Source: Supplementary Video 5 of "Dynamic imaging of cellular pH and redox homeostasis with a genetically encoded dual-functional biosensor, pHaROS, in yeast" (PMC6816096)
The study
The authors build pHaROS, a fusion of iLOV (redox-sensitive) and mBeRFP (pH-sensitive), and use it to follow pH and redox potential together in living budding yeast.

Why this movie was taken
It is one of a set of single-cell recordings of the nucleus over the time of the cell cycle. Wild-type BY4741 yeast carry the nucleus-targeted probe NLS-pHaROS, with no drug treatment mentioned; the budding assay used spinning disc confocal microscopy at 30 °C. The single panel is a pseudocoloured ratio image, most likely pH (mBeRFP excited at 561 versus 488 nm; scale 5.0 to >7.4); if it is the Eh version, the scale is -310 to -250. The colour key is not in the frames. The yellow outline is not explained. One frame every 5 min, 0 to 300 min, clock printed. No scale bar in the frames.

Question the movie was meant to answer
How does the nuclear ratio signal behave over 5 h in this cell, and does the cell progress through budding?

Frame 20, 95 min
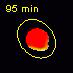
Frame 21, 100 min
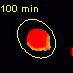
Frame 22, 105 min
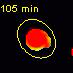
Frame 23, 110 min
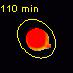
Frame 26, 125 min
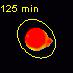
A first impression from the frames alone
The nucleus repeatedly projects toward the same cell pole without dividing. Seen: after an early tab at 10 to 30 min, the nucleus extends a corner, lobe, beak or stalk toward the same end of the cell at 95 to 150, 160 to 190 and 200 to 290 min, rounding up in between. The direction wobbles along the flank but returns to the same sector, close to one pole of the long axis of the outline. The projection does not cross the outline and the main body barely moves. Inference: a spindle pole body could be tugged by cytoplasmic microtubules anchored at a polarised cortical site, perhaps a presumptive bud site that is never used. A nuclear envelope flare beside the nucleolus could also do it. Established: microtubules orient the yeast nucleus toward the bud, and mitotically delayed yeast can form nuclear flares. Repetition over hours in a cell with no outlined bud is not explained by the background.

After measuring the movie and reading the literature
A stalled yeast nucleus keeps sprouting one stalk
In one yeast cell that never buds, the nucleus puts out a small beak or stalk on the same side in about four spells over five hours; the cause was not tested, and a known kind of outgrowth of the nuclear envelope is the likeliest guess.

What cannot be told comes first. No marker, drug or z-stack in this material identifies the projection, and no normally dividing nucleus could be measured cleanly as a control. The cause is therefore open; the shape change is not.

In one cell, 34 of 61 frames carry a tab on the nucleus, in about four spells (10-30, 95-150, 175-190 and 200-290 min), and all 34 point into one 50-degree sector at the lower right. No comparable bulge appears in any other direction. It grows from a blunt corner to a stalk of about 7 pixels, roughly 1 micrometre by the figure's scale bar. The nuclear body barely moves.

The wording needs narrowing. The sector lies between a neighbouring cell (16-20 degrees) and the outline's long-axis pole (47 degrees), so neither can be named as the target. At 295 min a detached spot remains where the stalk was, so some retractions may be necks below threshold or out of focus. The Eh movie, apparently of the same cell, does not show the stalk, and its noisy tabs mostly point elsewhere. The printed figure and the movie disagree at 30 and 300 min. Against a display artefact, the green and DIC merge in Figure S13B shows the stalk at four time points.

The authors class the cell as unable to enter S phase. They print the stalk, but no passage I read mentions it.

Pulling on the spindle pole body would suit the quick changes and the beak shape. But the body does not follow the projection, and in the one other clear case, seven frames of other3, the tab points away from the bud. The spindle pole body normally aligns with the bud site, opposite the nucleolus. That leans towards a nucleolar-side envelope flare, although flares belong mainly to mitotic delay and G1 protrusions to lipid mutants. My judgement is flare 45%, tugging 25%, bleb or inclusion 15%, display or focus 10%, other 5%.

The nearest paper opened, PMC5201014, already shows deformation toward the nucleolus in G1 arrest and microtubule-dependent elongation in quiescence. What remains new is small: one wild-type unbudded cell, about four spells, one sector. Imaging nucleolus, spindle pole body and vacuole in z-stacks, with and without nocodazole, would decide the cause.

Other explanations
1. Microtubule tugging of the spindle pole body toward a fixed cortical site (first reader), about 25%. Seen, for: beak and stalk shapes, quick appearance and loss, wobble within one sector. Also, microtubule-dependent nuclear elongation exists in quiescent yeast. Against: the body does not move toward the projection; in 200-295 min its mean x is 0.9 px further away than in tab-free frames, with drift confounded. In the 1 other cell with a clear tab it points away from the bud. Deciding tests (tubulin and Spc42 markers, nocodazole) cannot be run here.
2. Nucleophagy bleb, or a probe inclusion beside the nucleus, about 15%. For: thin neck, detached spot at 295 min; release of small pieces of nucleus is known (abstract only). Against: the late stalk lasts about 90 min and Fig S13B at 300 min shows it attached. No vacuole or aggregate marker.
3. Display, threshold or focus effects as the main cause, about 10%. For: saturated red, hard threshold, compression, absence in other6. Against: present in the fluorescence merge, one sector only. It probably does explain part of the apparent retraction.
4. Something else, about 5%.

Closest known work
Nearest, opened: PMC5201014. Budding yeast nuclear shape in 3D; deformation toward the nucleolus in alpha-factor G1 arrest (dumbbell, reported not to need microtubules) and microtubule-dependent elongation in quiescence. Same: non-mitotic, oriented deformation. Differs: induced arrest or starvation, populations.
PMC12090705 (opened): Nem1 depletion gives a single rDNA-bearing protrusion, also in G1; control lacks it. Same: one finger per nucleus. Differs: mutant.
PMC10298490 (opened): review of flares beside the nucleolus and finger-like projections in mitotic delay. Differs: stage.
PMC2222239 (opened): envelope 'escapades' with Esc1 overexpression. Differs: overexpression, dividing cells.
PMC9375157 and PMC7352367: not opened, search abstracts only.
Left as new: only that 1 wild-type unbudded cell shows about 4 spells of projection in one sector over 5 h. I did not find that in print, within title and abstract searches of open papers.

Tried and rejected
Repeated frames: none near-identical. Eh movie other6 as a second view: no stalk, and measured tabs mostly in other directions; its mask edge is noisy, but the result does not support the finding. other1, other4, other7 as negative controls: invalid, the measurement flags tabs everywhere. Pole versus neighbour contact: not separable. Nuclear body following the projection, as pulling might give: not seen. Automatic tab reading in other3 frames 1, 2, 3 and 37: not judged, not counted.

